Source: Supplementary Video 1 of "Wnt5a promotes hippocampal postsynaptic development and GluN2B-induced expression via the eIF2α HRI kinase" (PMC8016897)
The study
The authors treat cultured mouse hippocampal neurons, brain slices and synaptosomes with the secreted ligand Wnt5a, with or without an inhibitor of HRI (a kinase that phosphorylates the translation factor eIF2α), and examine synapse structure, protein expression and NMDA receptor function.

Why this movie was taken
It is the control of a set of four (control, recombinant Wnt5a, Wnt5a plus HRI inhibitor, inhibitor alone) used to compare actin dynamics in dendritic protrusions. Neurons from embryonic day 18 C57BL/6J mice were transfected with EGFP-LifeAct, which labels F-actin (shown in greyscale, brighter means more signal), at day 7 in vitro and filmed at day 10, at 37 °C, on a spinning disc microscope with a 100× oil objective. Single panel; one frame every 3 s for 1 min 30 s (clock in min:s). A scale bar is drawn but its length is not given.

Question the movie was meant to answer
In an untreated neuron, do the protrusions and the F-actin signal within them move over 90 s, and if so how much and in which direction?

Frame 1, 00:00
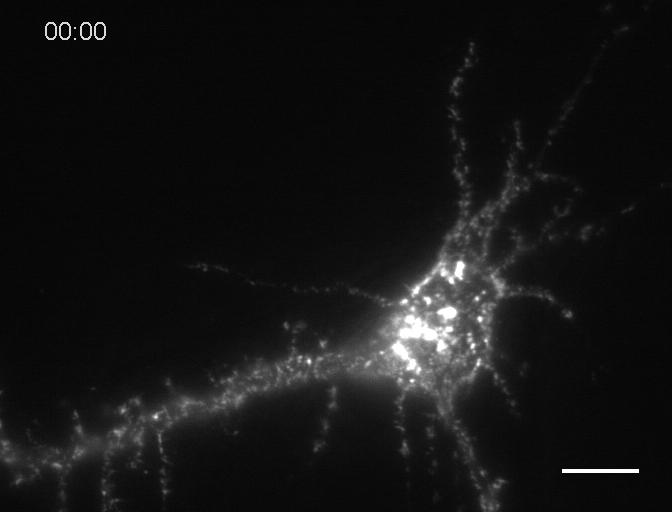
This is a hippocampal neuron at day 10 in vitro, when dendrites are usually extending filopodia and converting some into early spines as synapses form. Actin drives both structures. Filaments typically grow at barbed ends against the membrane while myosin pulling and disassembly return subunits from the rear, so a protrusion advances, stalls or retracts according to that balance. In spines studied elsewhere, F-actin falls into a dynamic pool renewed in under a minute and a stable pool with a time constant near 17 min [PMC4122166], so a 90 s film can catch protrusion movement and rearrangement of the first pool, but hardly spine maturation. This untreated cell sets the baseline against which Wnt5a and HRI inhibition will be compared.

The neuron has one thick main dendrite. From the opposite pole of the soma a tapering trunk splits into several fine beaded branches, and a third, thinner neurite leaves the base of the soma, so the cell is multipolar with one dominant dendrite. LifeAct marks F-actin as dense puncta along the main dendrite, which carries short protrusions, some with brighter ends, probably filopodia and immature spines. Longer, beaded thin processes leave both dendrite and soma, and one curved process ends in a bright tip; some may be axonal, which LifeAct alone cannot tell. The soma has a cortical actin rim and very bright clumps, possibly F-actin aggregates or accumulated reporter; the brightest are saturated, so actin amounts cannot be compared there. One frame cannot show whether any protrusion is growing or retracting.

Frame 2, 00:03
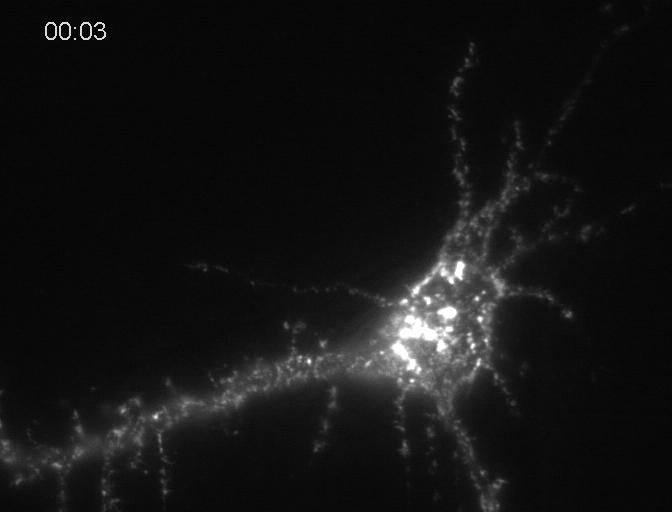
Over these 3 s the neuron holds its shape. The curved process with the bright actin tip and the thinner one below it keep their length and course, and the protrusions along the thick dendrite show no clear extension or retraction. Slight differences among the dim puncta are no larger than frame-to-frame flicker.

This stillness does not mean the actin is inactive. In other neurons, dendritic filopodia typically move at up to a few micrometres per minute, so 3 s would shift a tip by only about the resolution limit. Filaments can also exchange subunits while the total LifeAct signal stays constant, as when growth at the tip matches disassembly behind it.

The bright clumps in the soma keep their shape and arrangement, so they are not being rapidly transported or broken up. The soma has not drifted measurably either, which makes it a useful reference for judging later protrusion movement.

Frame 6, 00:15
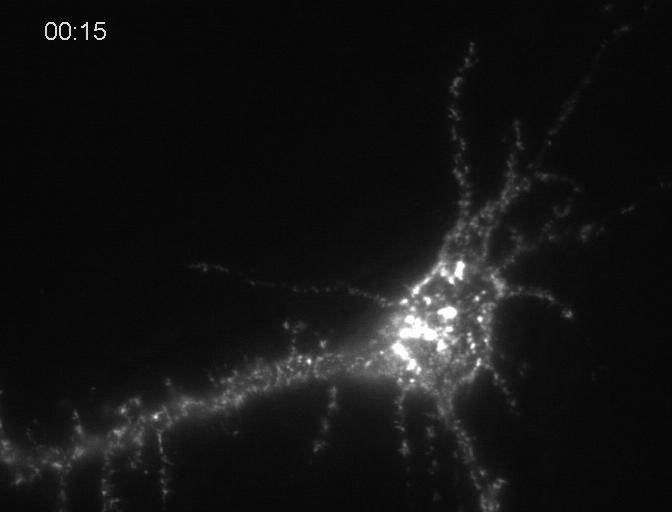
The neuron still makes no net movement over these 12 s. The branched protrusion on the thick dendrite near the soma keeps its stalk and bright ends, and the thin processes around the soma keep their length and course. If the soma is 10-20 µm across, as is typical, the clear actin-rich tips have shifted by less than about a tenth of a micrometre. A tip travelling at even 1 µm per minute would have gone twice that far, so these protrusions are not merely moving slowly: they are paused or held, with no measurable net displacement of the filaments at their tips.

The actin puncta along the dendrite and thin processes also stay in place, with no drift toward tip or soma. This suggests anchored patches, perhaps beneath the membrane or at adhesions, rather than travelling cargo. Subunits could still be exchanging within each patch, which steady LifeAct signal cannot reveal. The somatic clumps remain equally fixed.

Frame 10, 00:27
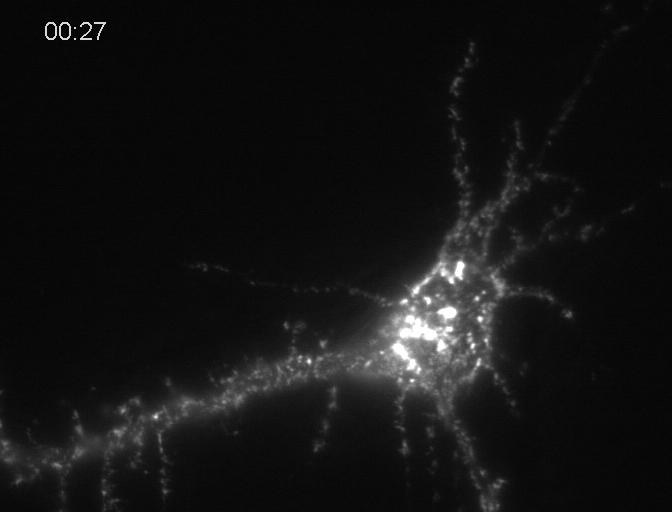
The neuron holds a fixed arrangement: over these 12 s no protrusion lengthens, retracts or swings. The forked protrusion near the soma keeps its stalk and the outline of both ends, so its filaments show no local remodelling either. The thin processes below the dendrite keep their tips and bead spacing. LifeAct signal has fallen by nearly 5% since 00:03, in the soma and dendrite as well as the faint distal branches, and tips do not recede with it. That cell-wide decline fits bleaching of the reporter rather than loss of filaments from particular branches.

The stability now spans 27 s, a substantial part of the renewal time reported for the dynamic actin pool in spines. If turnover here is similar, many subunits have been replaced while local assembly matched disassembly closely enough to preserve every patch. A slower, cross-linked filament pool would look the same, and only photobleaching or photoactivation of selected patches could separate them. The somatic clumps also persist unchanged, which would fit stable aggregates.

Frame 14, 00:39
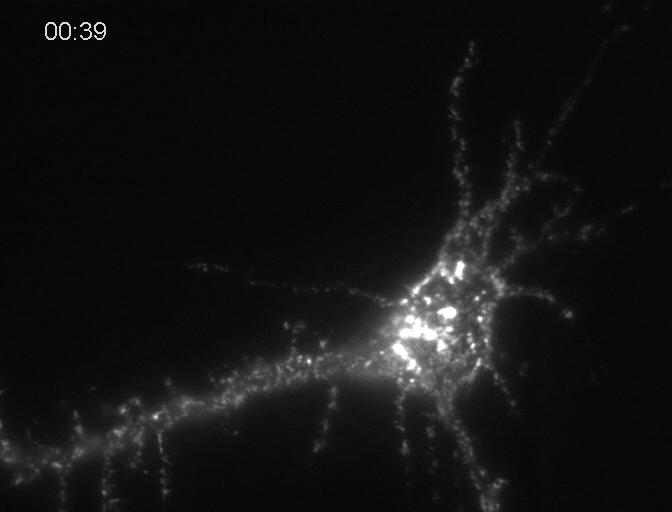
The neuron again holds its protrusions and actin patches in place, with no advance or withdrawal in these 12 s. The forked protrusion keeps its stalk and both ends, and the beaded thin processes keep their tips. The curved process keeps its length and the shape of its actin tip, so filaments there show no local rearrangement.

A brief pause in a few filopodia becomes a less likely explanation as the whole visible set stays still for 39 s, because independent protrusions should rarely all pause together. In LifeAct-expressing cortical neurons of similar age, only about 30% of control filopodia averaged less than 0.77 µm per minute at the tip over 5 min [PMC9998662]. More probably, the protrusions here are held by adhesion to the substrate or neighbouring unlabelled cells, or by cross-linked actin. The reporter might also contribute: in other cells, LifeAct slows actin remodelling as its expression rises, apparently by reducing cofilin binding to filaments [PMC6397297]. Expression level is unknown here, and the bright somatic clumps, still fixed, do not settle it.

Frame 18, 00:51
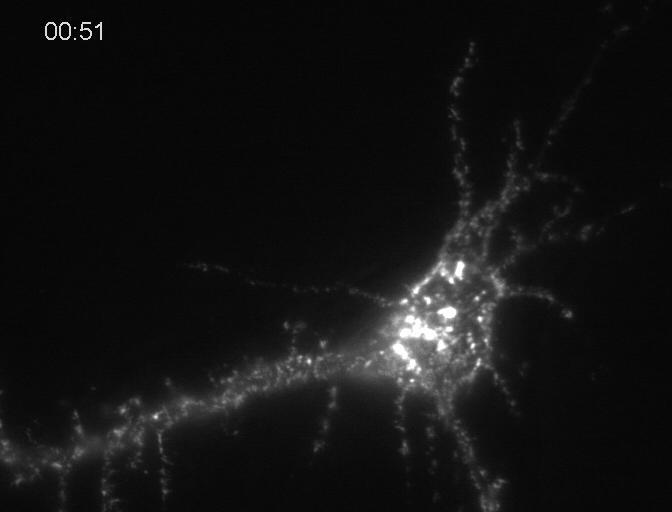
The neuron keeps its protrusions and actin patches in place for another 12 s. The forked protrusion near the soma retains its stalk and both ends, the short one beside it is unchanged, and the thin process leaving the opposite side of the soma keeps its course. The curved process holds its actin tip in the same place and shape.

After 51 s, and assuming the soma size used earlier, the clear actin-rich tips have still moved less than about a tenth of a micrometre. Actively exploring filopodia in other young neurons would have covered several times that distance. The same limit applies at each moment so far, so the forked ends have made no reversible excursions of spine-head size either. What remains possible is motion below this limit, motion in depth, or exchange of subunits that leaves each patch unaltered. The somatic clumps remain fixed.

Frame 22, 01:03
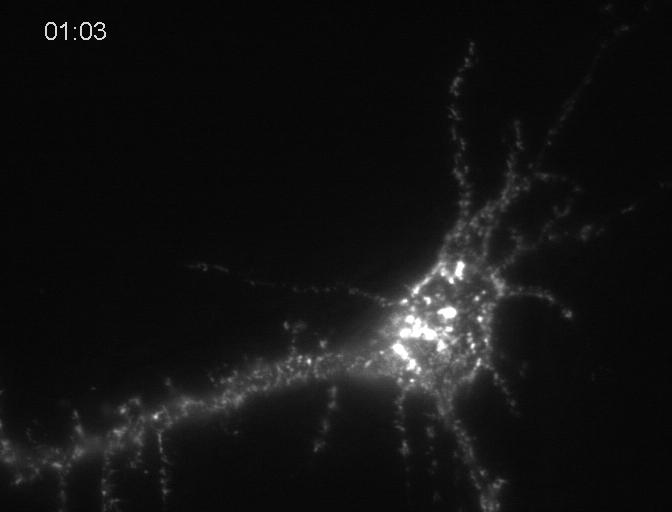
The neuron stays fixed for another 12 s, with no protrusion growing, withdrawing or swinging. The forked protrusion near the soma keeps its stalk and both ends, and the curved process keeps its actin tip in place. LifeAct signal is now about 10% lower than at 00:03, still without tip displacement, as expected from bleaching rather than filament loss.

The film now covers 63 s, longer than the renewal time reported for the dynamic actin pool in spines. If that rate applies here, the patches have outlasted most of their original subunits, and anchored nucleators, adhesions or scaffolds must be rebuilding filaments at the same sites. Such rebuilding should make individual patches brighten and fade as assembly and disassembly drift out of step, yet no patch clearly appears, disappears or changes shape. That weakens the case for rapid renewal and strengthens the alternative of long-lived, cross-linked or reporter-stabilised filaments. The beads along the thin processes also keep their spacing, so no detectable retrograde flow carries them rearward, although smooth treadmilling within an evenly labelled bundle would not show.

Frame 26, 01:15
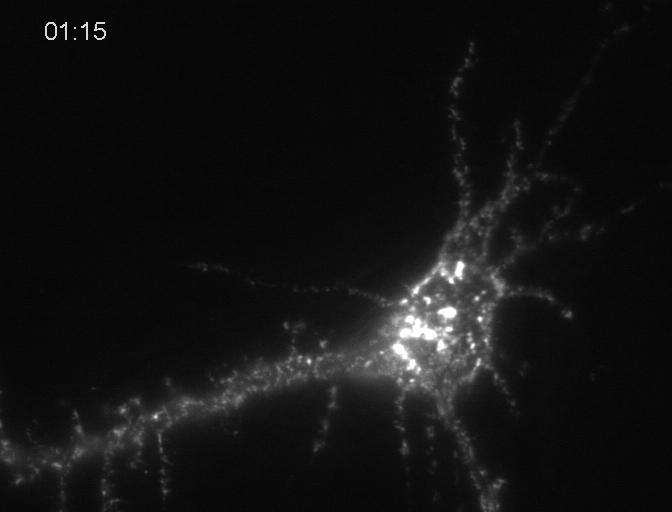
The neuron remains fixed through 01:15, with no growth, withdrawal or swing in its visible protrusions. The forked protrusion near the soma keeps its stalk and both ends, the curved process holds its actin tip in place, and the beads on the thin processes keep their spacing.

The cortical actin rim of the soma also keeps its outline, so there is no sign of the cell edge contracting or spreading. Cortical actin in other cells commonly exchanges within tens of seconds, so this rim could be renewing its filaments while tension and adhesion hold its shape. The faint puncta where the thick dendrite joins the soma also persist, and their brightness varies no more than noise, so they show no local assembly or disassembly. The absence of change therefore extends from protrusions to cortex and dendrite base. A cause acting across the whole cell, such as stabilised filaments or generally low actin activity, becomes more likely than separate anchors at each protrusion.

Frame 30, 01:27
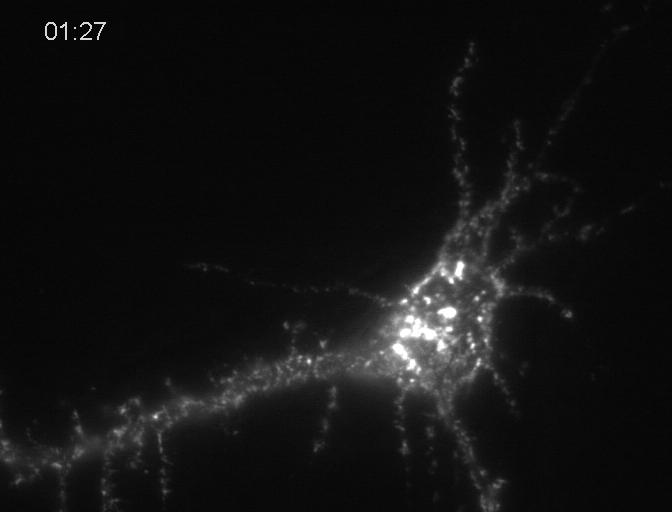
The neuron is as it began: over these 12 s no protrusion grows, withdraws or swings. The forked protrusion near the soma keeps its stalk and both ends, and the beaded processes beneath the dendrite keep their tips. The faint puncta at the dendrite base persist without travelling or changing beyond noise, so they give no evidence of local actin turnover.

Across 87 s, this untreated cell therefore shows no measurable protrusion movement and no preferred direction of actin flow. Long-lived cross-linked filaments, or filaments stabilised by LifeAct, explain this most simply. Closely balanced assembly and disassembly at anchored sites could still hide beneath a constant signal.

As a baseline, such quiet protrusions would make growth, retraction or shape change under Wnt5a easy to recognise. They leave almost no room to detect a further slowing by the HRI inhibitor, however, and one cell cannot show how typical this stillness is.

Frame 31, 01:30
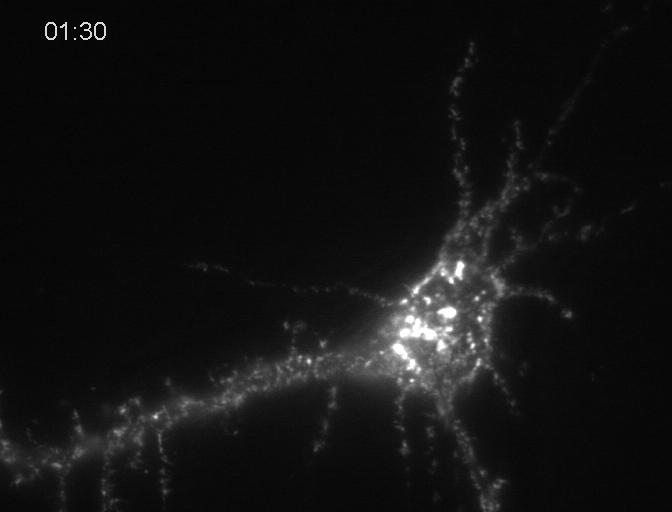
The neuron finishes the film unchanged: over these last 3 s its protrusions keep their tips, and the actin patches on the soma, thick dendrite and thin processes stay in place. The cortical rim and the somatic clumps keep their outlines too.

For the full 90 s, the answer is no extension or retraction and no direction of F-actin movement. More than 300 actin patches can be followed from start to end; nearly all stay within about a tenth of a micrometre, if the soma is of ordinary size, and keep their local pattern. LifeAct signal falls about 13% after 00:03 by a similar fraction in most of the cell, as bleaching would.

The companion neuron given Wnt5a, filmed the same way, has protrusions that visibly bend and change shape within tens of seconds, so this kind of film can show actin motility when it occurs. The untreated cell's stillness is therefore real at this scale. Stable cross-linked filaments, LifeAct stabilisation or an inactive, stressed cell are all possible; renewal so well balanced that no patch fluctuates is less likely. Photobleaching single patches would measure turnover directly, and cells expressing less reporter would test LifeAct stabilisation.

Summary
Neurons at this stage, day 10 in vitro, usually use actin to extend filopodia and turn some into spines. Tip assembly, rearward pulling and disassembly together decide whether a protrusion grows, holds or retracts. In this untreated neuron, LifeAct marks F-actin in the somatic cortex, in puncta along one thick dendrite, in its protrusions, in smaller neurites at the opposite pole and base of the soma, and in beaded thin processes. From 00:00 to 01:30 the cell holds this arrangement. The forked protrusion near the soma keeps its stalk and both ends, the curved process keeps its actin tip in place, and the bright somatic clumps stay fixed. The only steady change is a loss of about 13% of LifeAct signal after 00:03, similar in soma, dendrite and branches, which fits bleaching. In spines studied elsewhere, a dynamic actin pool renews in under a minute and a stable pool takes about 17 min [PMC4122166]. Because patches here keep place and shape and scarcely fluctuate in brightness beyond noise, long-lived cross-linked or LifeAct-stabilised filaments are more likely than rapid renewal, which would have to be very closely balanced.

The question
The visible protrusions show no extension or retraction over 90 s, and their F-actin signal shows no movement toward tip or soma. Comparing 00:00 with 00:51 and 01:30 shows this best: the forked protrusion, the curved process and the thin processes beneath the dendrite match. Nearly all actin patches stay within about a tenth of a micrometre, taking the soma as 10-20 µm across because the scale bar has no stated length. This argues against small reversible movements as well as sustained ones. Movement in depth and treadmilling within evenly labelled bundles remain possible. The companion Wnt5a-treated neuron visibly reshapes its protrusions on the same timescale, so the method can show motility. One cell per film cannot establish the control average or attribute that difference to Wnt5a.

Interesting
First, the thin processes carry separate actin patches that keep their spacing throughout. These could be anchored nucleation sites, adhesions or nascent synaptic contacts. I am confident the patches persist, but not what they are. Co-labelling Arp2/3, adhesion and synaptic proteins, with photobleaching of single patches, would test this.

Second, the whole cell is still, and its soma contains very bright, immobile clumps. The clumps could be stable F-actin or accumulated reporter, and the second would suggest high expression; LifeAct slows actin remodelling in other cells as its expression rises [PMC6397297]. A stressed cell is another possibility, since stressed neurons can store actin in cofilin rods that reduce filament turnover [PMC8119500]. The stillness is clear; its cause is uncertain. Phalloidin and cofilin staining, a viability marker, and comparison of low- and high-expressing cells would separate these.

Third, one forked protrusion on the thick dendrite keeps two actin-rich ends. It could be a branched filopodium or spine, or two neighbouring protrusions overlapping in projection. I am moderately sure it is branched. A z-stack with a membrane marker would settle the shape, and pre- and postsynaptic staining would show whether each end contacts an axon.

